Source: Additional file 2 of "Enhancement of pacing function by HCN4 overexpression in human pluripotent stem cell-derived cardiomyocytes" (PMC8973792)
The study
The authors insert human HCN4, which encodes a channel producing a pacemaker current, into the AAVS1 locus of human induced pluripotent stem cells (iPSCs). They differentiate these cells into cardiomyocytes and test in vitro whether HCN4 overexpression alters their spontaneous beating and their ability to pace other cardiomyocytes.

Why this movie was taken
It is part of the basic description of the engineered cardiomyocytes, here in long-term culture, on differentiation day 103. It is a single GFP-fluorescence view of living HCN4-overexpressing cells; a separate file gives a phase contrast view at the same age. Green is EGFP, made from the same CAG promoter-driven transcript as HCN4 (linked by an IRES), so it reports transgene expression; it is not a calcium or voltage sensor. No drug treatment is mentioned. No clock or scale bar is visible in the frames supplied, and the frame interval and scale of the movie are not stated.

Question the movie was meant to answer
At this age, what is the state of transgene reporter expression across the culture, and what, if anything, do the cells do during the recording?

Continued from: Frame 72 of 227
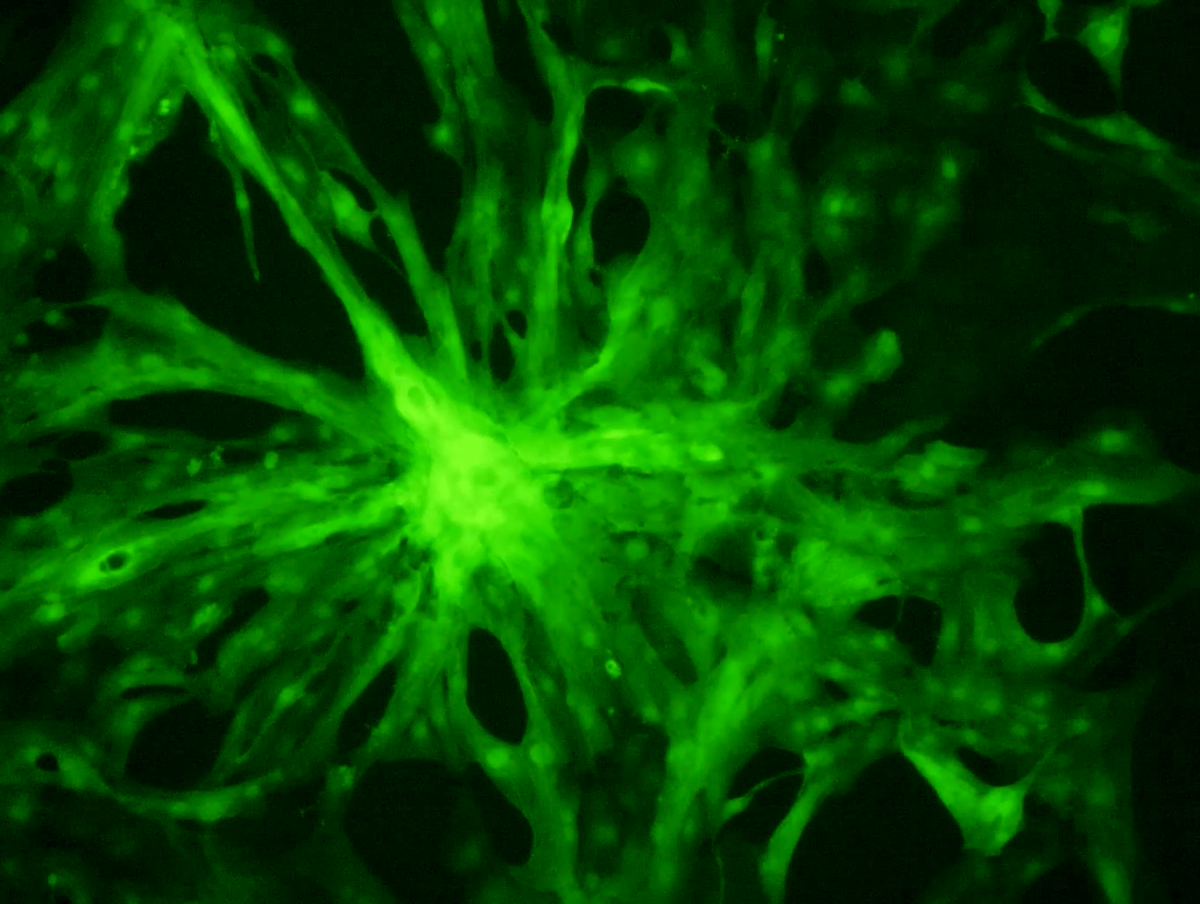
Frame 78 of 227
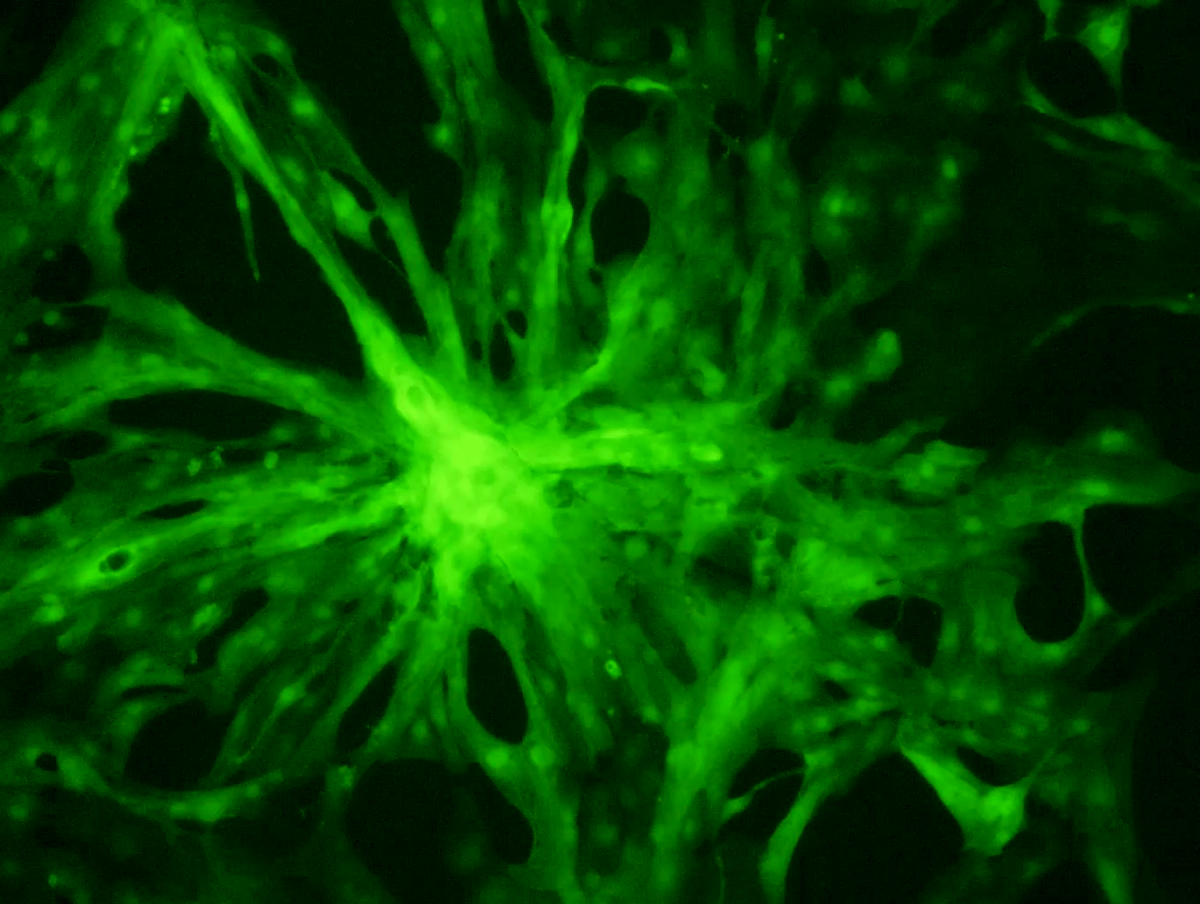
The network passes from peak shortening into uneven relaxation. At frame 78 the layered cells have slid back almost to rest, but the bright cell in the thick bundle reaches its farthest position toward the hub, and the small rounded cell among the strands has begun to ease outward.

The thick bundle again relaxes later than the tissue beyond its end, so the delay belongs to the network and was not an accident of one beat. Cells in the bundle may be excited slightly later, may clear calcium more slowly, or may shorten more easily once the opposing pull of the layered region is gone. The last explanation needs no electrical difference between the regions.

EGFP is unchanged in hub and bundles as these cells move.

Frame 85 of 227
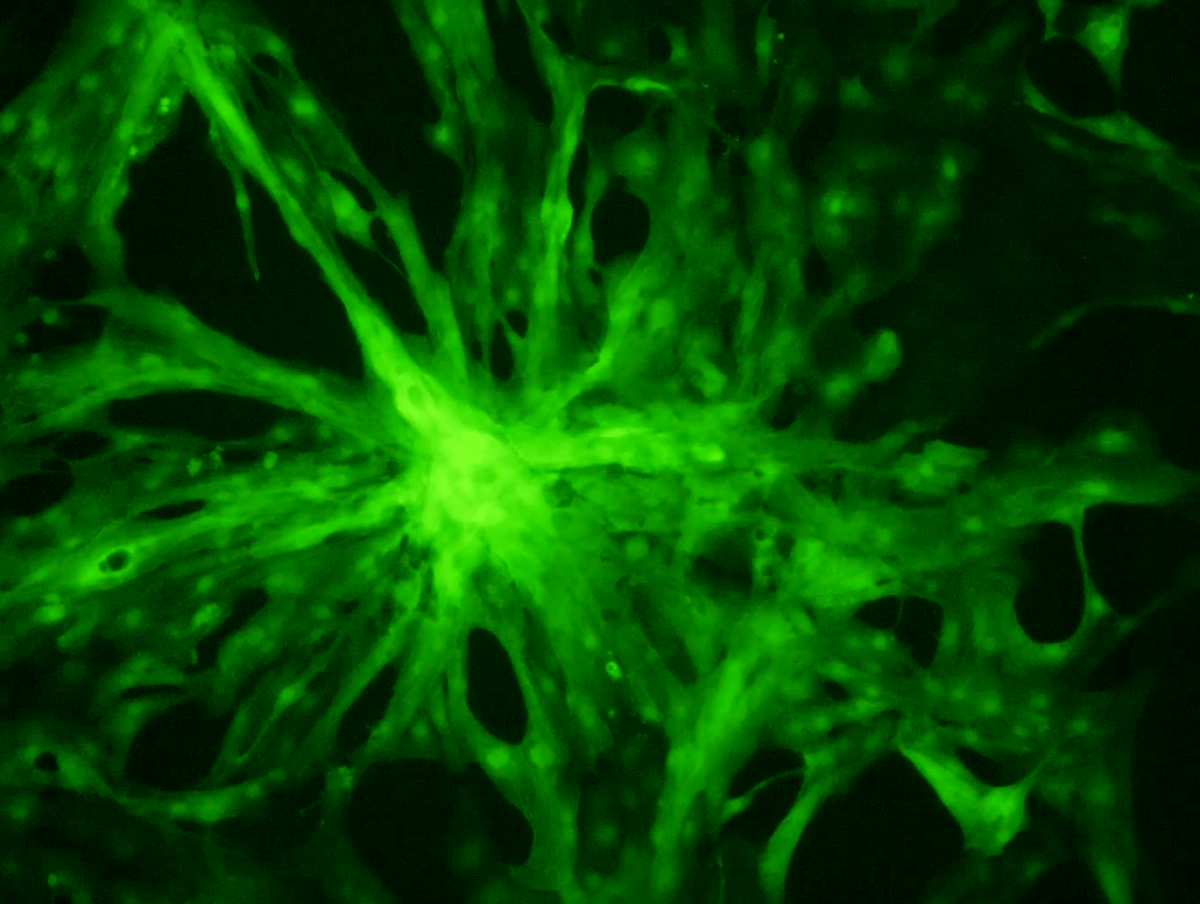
The network relaxes from its second contraction. The bright cell in the thick bundle, at its farthest pull when the interval opens, is back near its resting place by frame 85, and the small rounded cell among the strands has returned as well. The hub again swings slightly past rest, and the layered cells overshoot toward the hub.

One part lags: a slender strand beyond the round opening, beside the dim sheet of cells, is still clearly displaced. Either its cells are activated late and release late, or they are being pulled by neighbours that have not yet relaxed. Such staggered relaxation means that force falls gradually across the culture, while individual patches let go quickly.

EGFP remains at the same level, so neither calcium nor voltage can be read from this cycle, only its mechanical end.

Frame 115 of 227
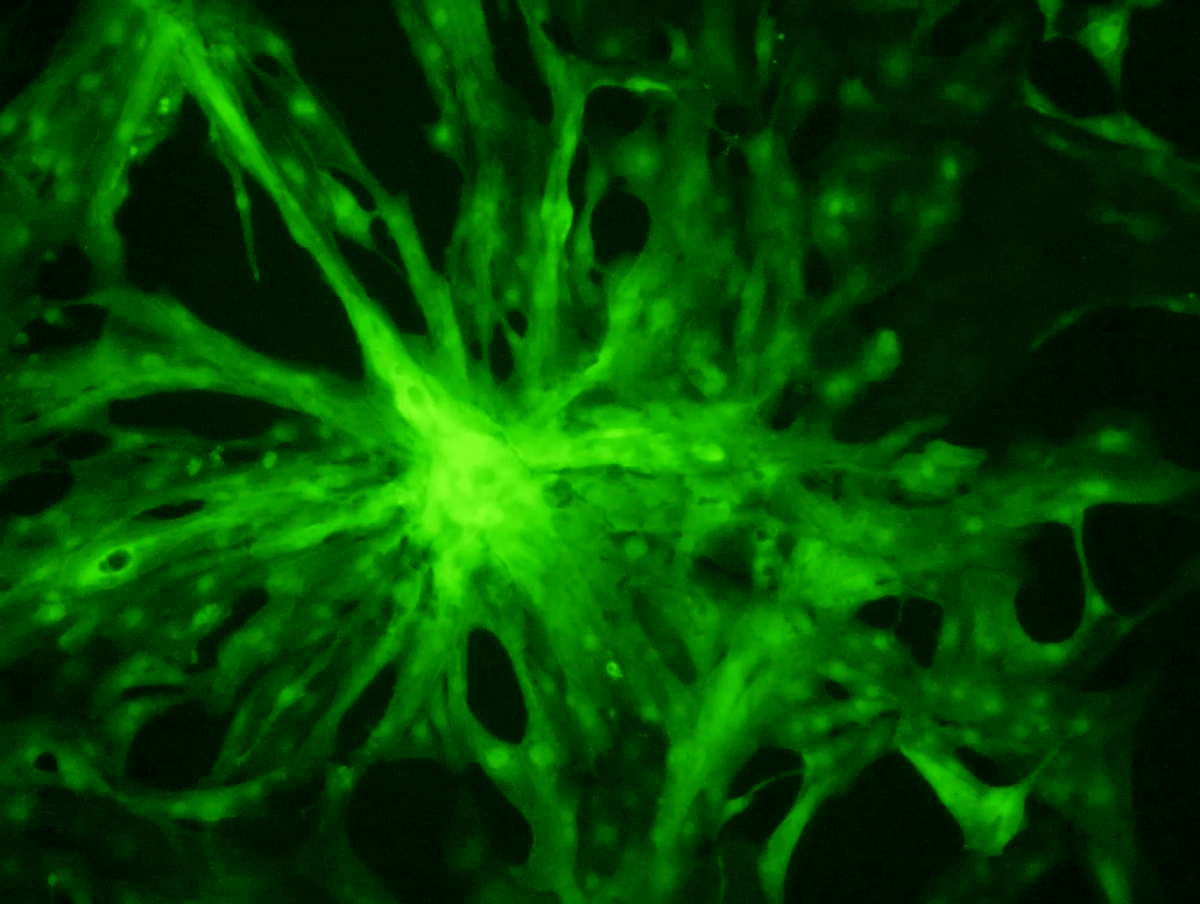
The network completes relaxation and settles into another mechanical diastole. Remaining displacement is small by frame 91 and close to the resting level by about frame 98. The hub, the bright cell in the thick bundle and the layered cells then keep their places to frame 115. They come to rest where they did after the first beat, so two cycles have left no lasting change in the bundles.

The long pause puts most of the network's stillness between beats, when any HCN4 current would act. If the file plays in real time at 25 to 30 frames per second, the 53 frames between the two onsets would be about 2 seconds; this is a guess, because the true frame interval is not given.

EGFP remains steady across hub and bundles, and reporter persistence now sits alongside working contraction and relaxation.

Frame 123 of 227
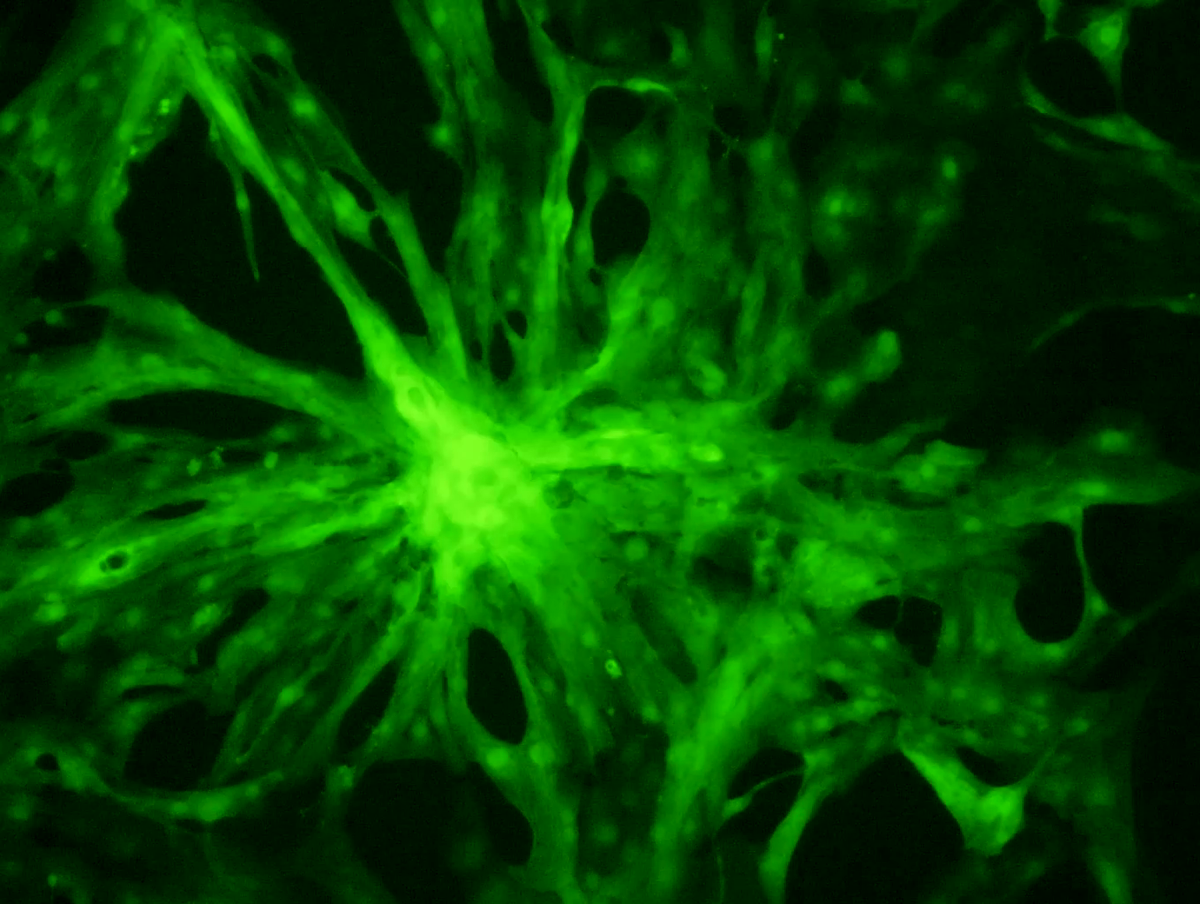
The network contracts a third time, with movement first seen at frame 117, 50 frames after the second onset. Because a new camera image arrives only about every six frames, intervals of 53 and 50 are consistent with one steady rhythm.

The layered cells again shift outward at the start. By frame 123 the bright cell in the thick bundle has been drawn about twice as far toward the hub as at onset, the small rounded cell among the strands has been tugged the same way, and the hub itself has shifted. About 70% of the trackable culture moves, so this is a network beat and not a local twitch. A repeating spatial pattern with steady spacing points to one dominant trigger captured by the rest through gap junctions, although a pacemaker just outside the field would look the same.

EGFP stays steady and does not say whether HCN4 current sets the interval.

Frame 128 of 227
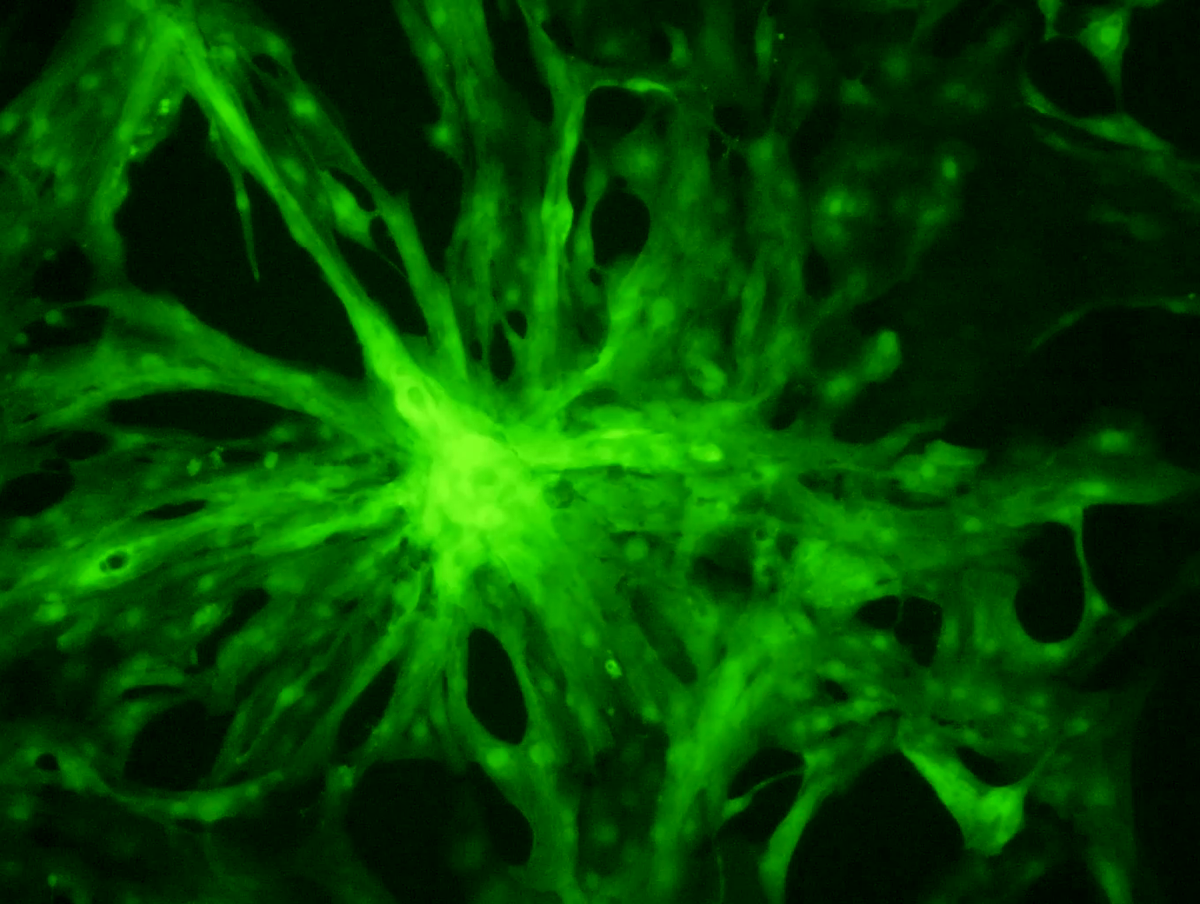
The network did not visibly change and stays contracted. The bright cell in the thick bundle, the small rounded cell among the strands and the layered cells all remain displaced from their resting places.

Force is presumably still being held against the adhesions, but these frames repeat one camera image. The stillness is neither rest nor a measured plateau, and it cannot be used to argue that no twitch occurred.

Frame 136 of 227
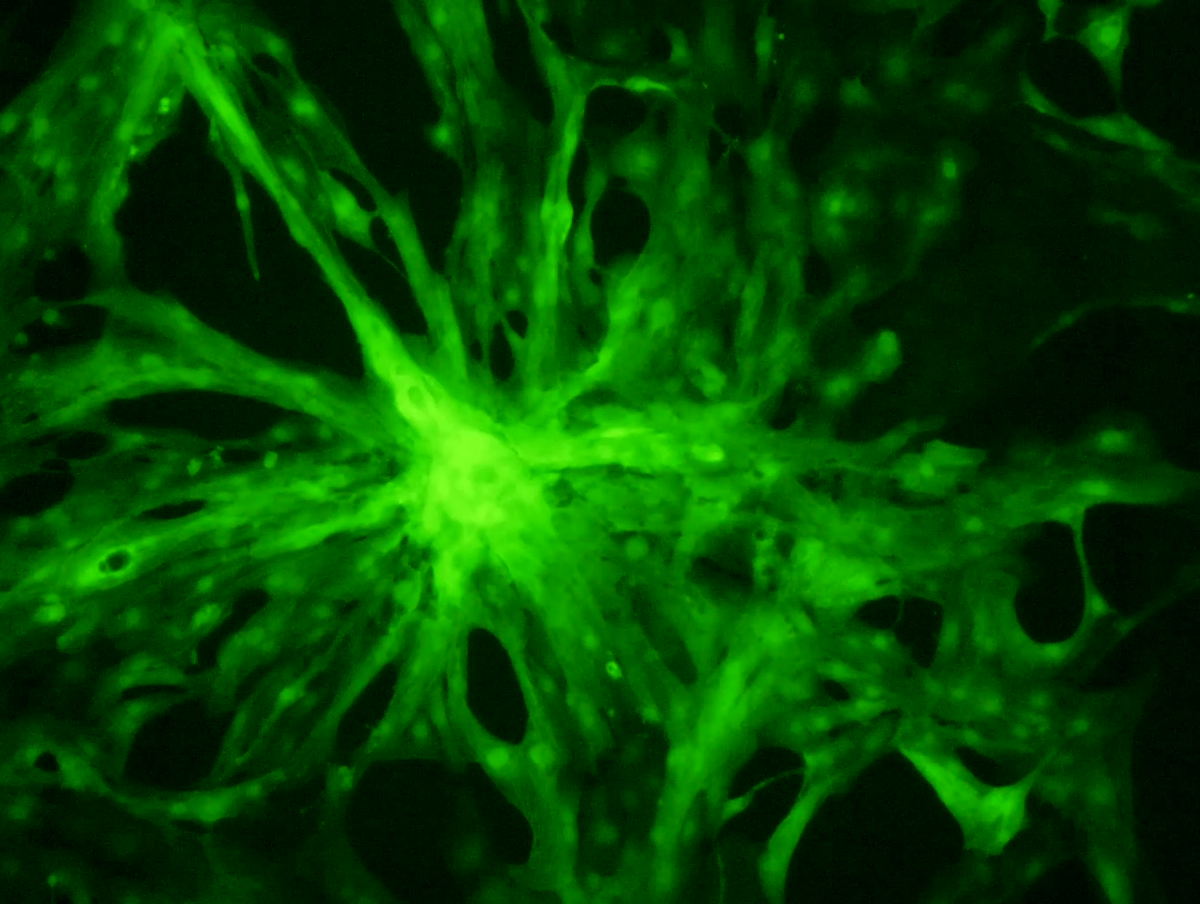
The network relaxes from its third contraction. At frame 130 the bright cell in the thick bundle is still pulled far toward the hub while the layered cells are already back near rest; by frame 136 the bright cell has nearly returned and the small rounded cell among the strands is in place again.

The layered cells and the margin of the dark pocket beside them are now displaced toward the hub, the reverse of their movement at onset. These cells therefore trace a two-way cycle: drawn outward early, then inward late. A passive patch lying between two contracting regions that release at different times would move like this, and so would an active patch that relaxes first. The recurring changes in cleft sharpness here have a mechanical origin in this cycle, at least in part.

EGFP holds steady, so movement remains the only readout of the beat.

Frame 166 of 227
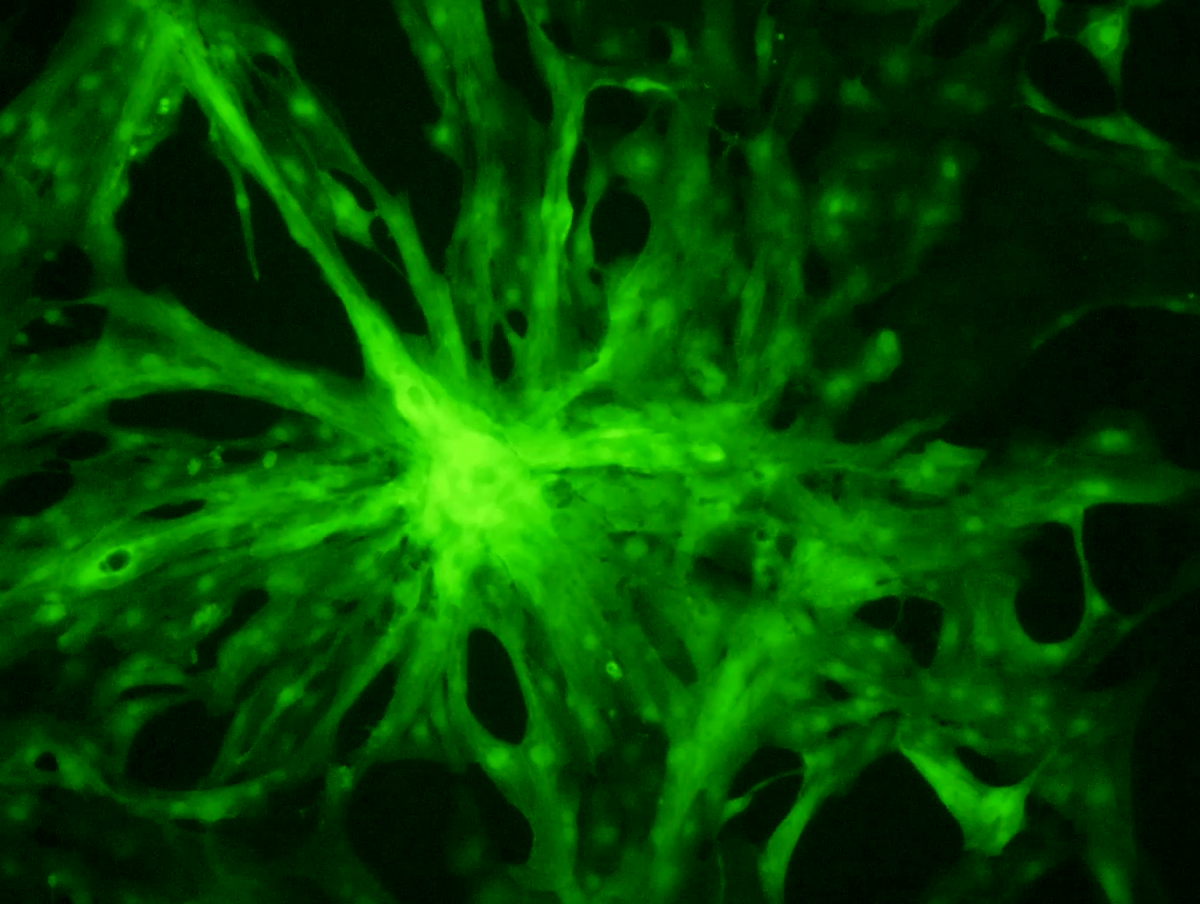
The network completes its relaxation and returns to rest. Residual displacement has almost gone by about frame 149; from then to frame 166 the hub, the thick bundle, the layered cells and the branching cell farther out hold their resting positions.

This third diastole matches the earlier ones in place and approximate length. A network failing to relax fully, as in calcium overload, would be expected to creep toward a more contracted resting state, and none is seen. If HCN4 current contributes to the rhythm it would be depolarising the membrane during this pause, but ordinary iPSC-cardiomyocyte automaticity could fill the same interval.

EGFP stays steady across hub and bundles.

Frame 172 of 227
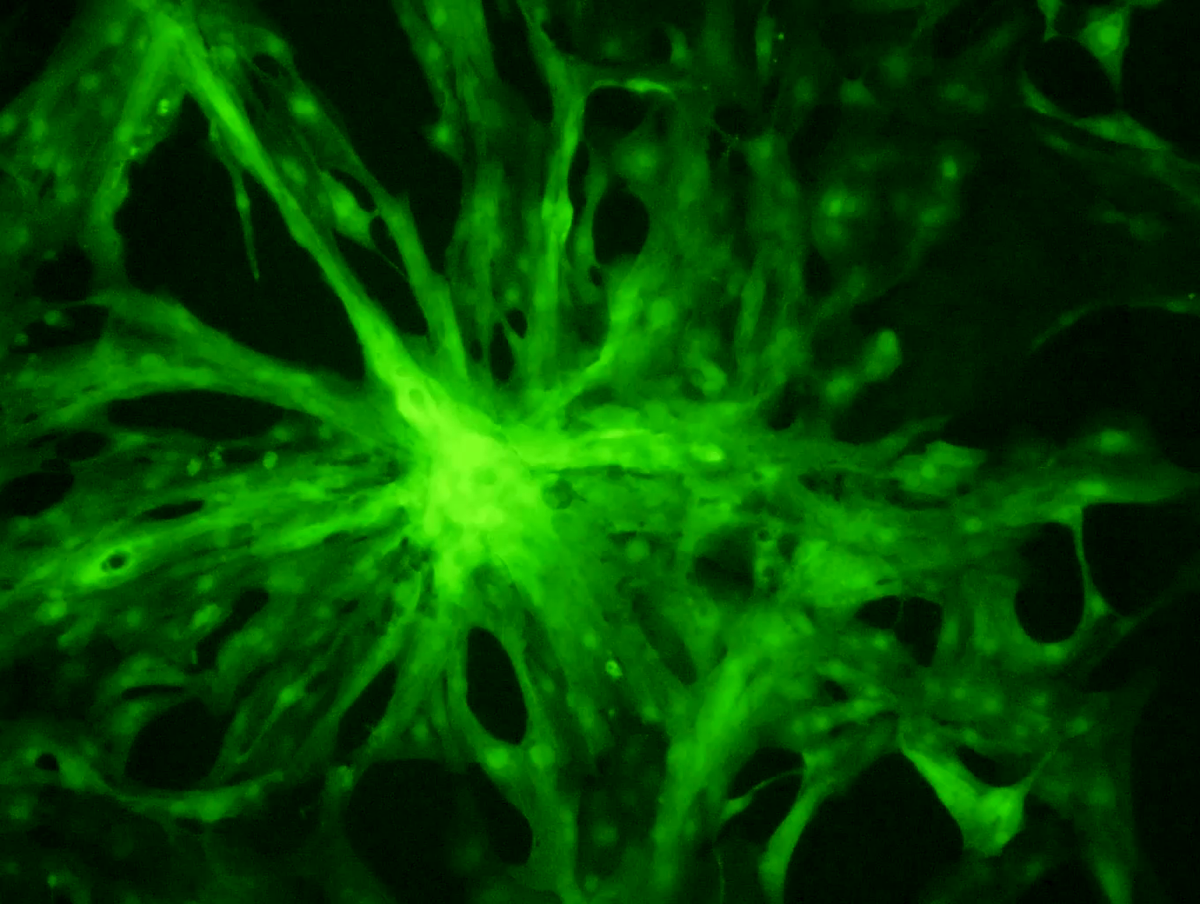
The network contracts a fourth time, at frame 168, 51 frames after the third onset. The rhythm is regular to within the spacing of the camera images, which suggests a stable trigger: variable or competing pacemaker sites would tend to alter either the interval or the pattern of pull.

The first movement is again largest in the layered cells, which shift outward while the outlying bundle comes in to meet them. The bright cell in the thick bundle and the small rounded cell among the strands have only begun moving toward the hub, each about halfway to the displacement reached in earlier beats. So the pattern of earlier and later regions is preserved from beat to beat.

EGFP is steady, and the cells' excitation is inferred from shortening.

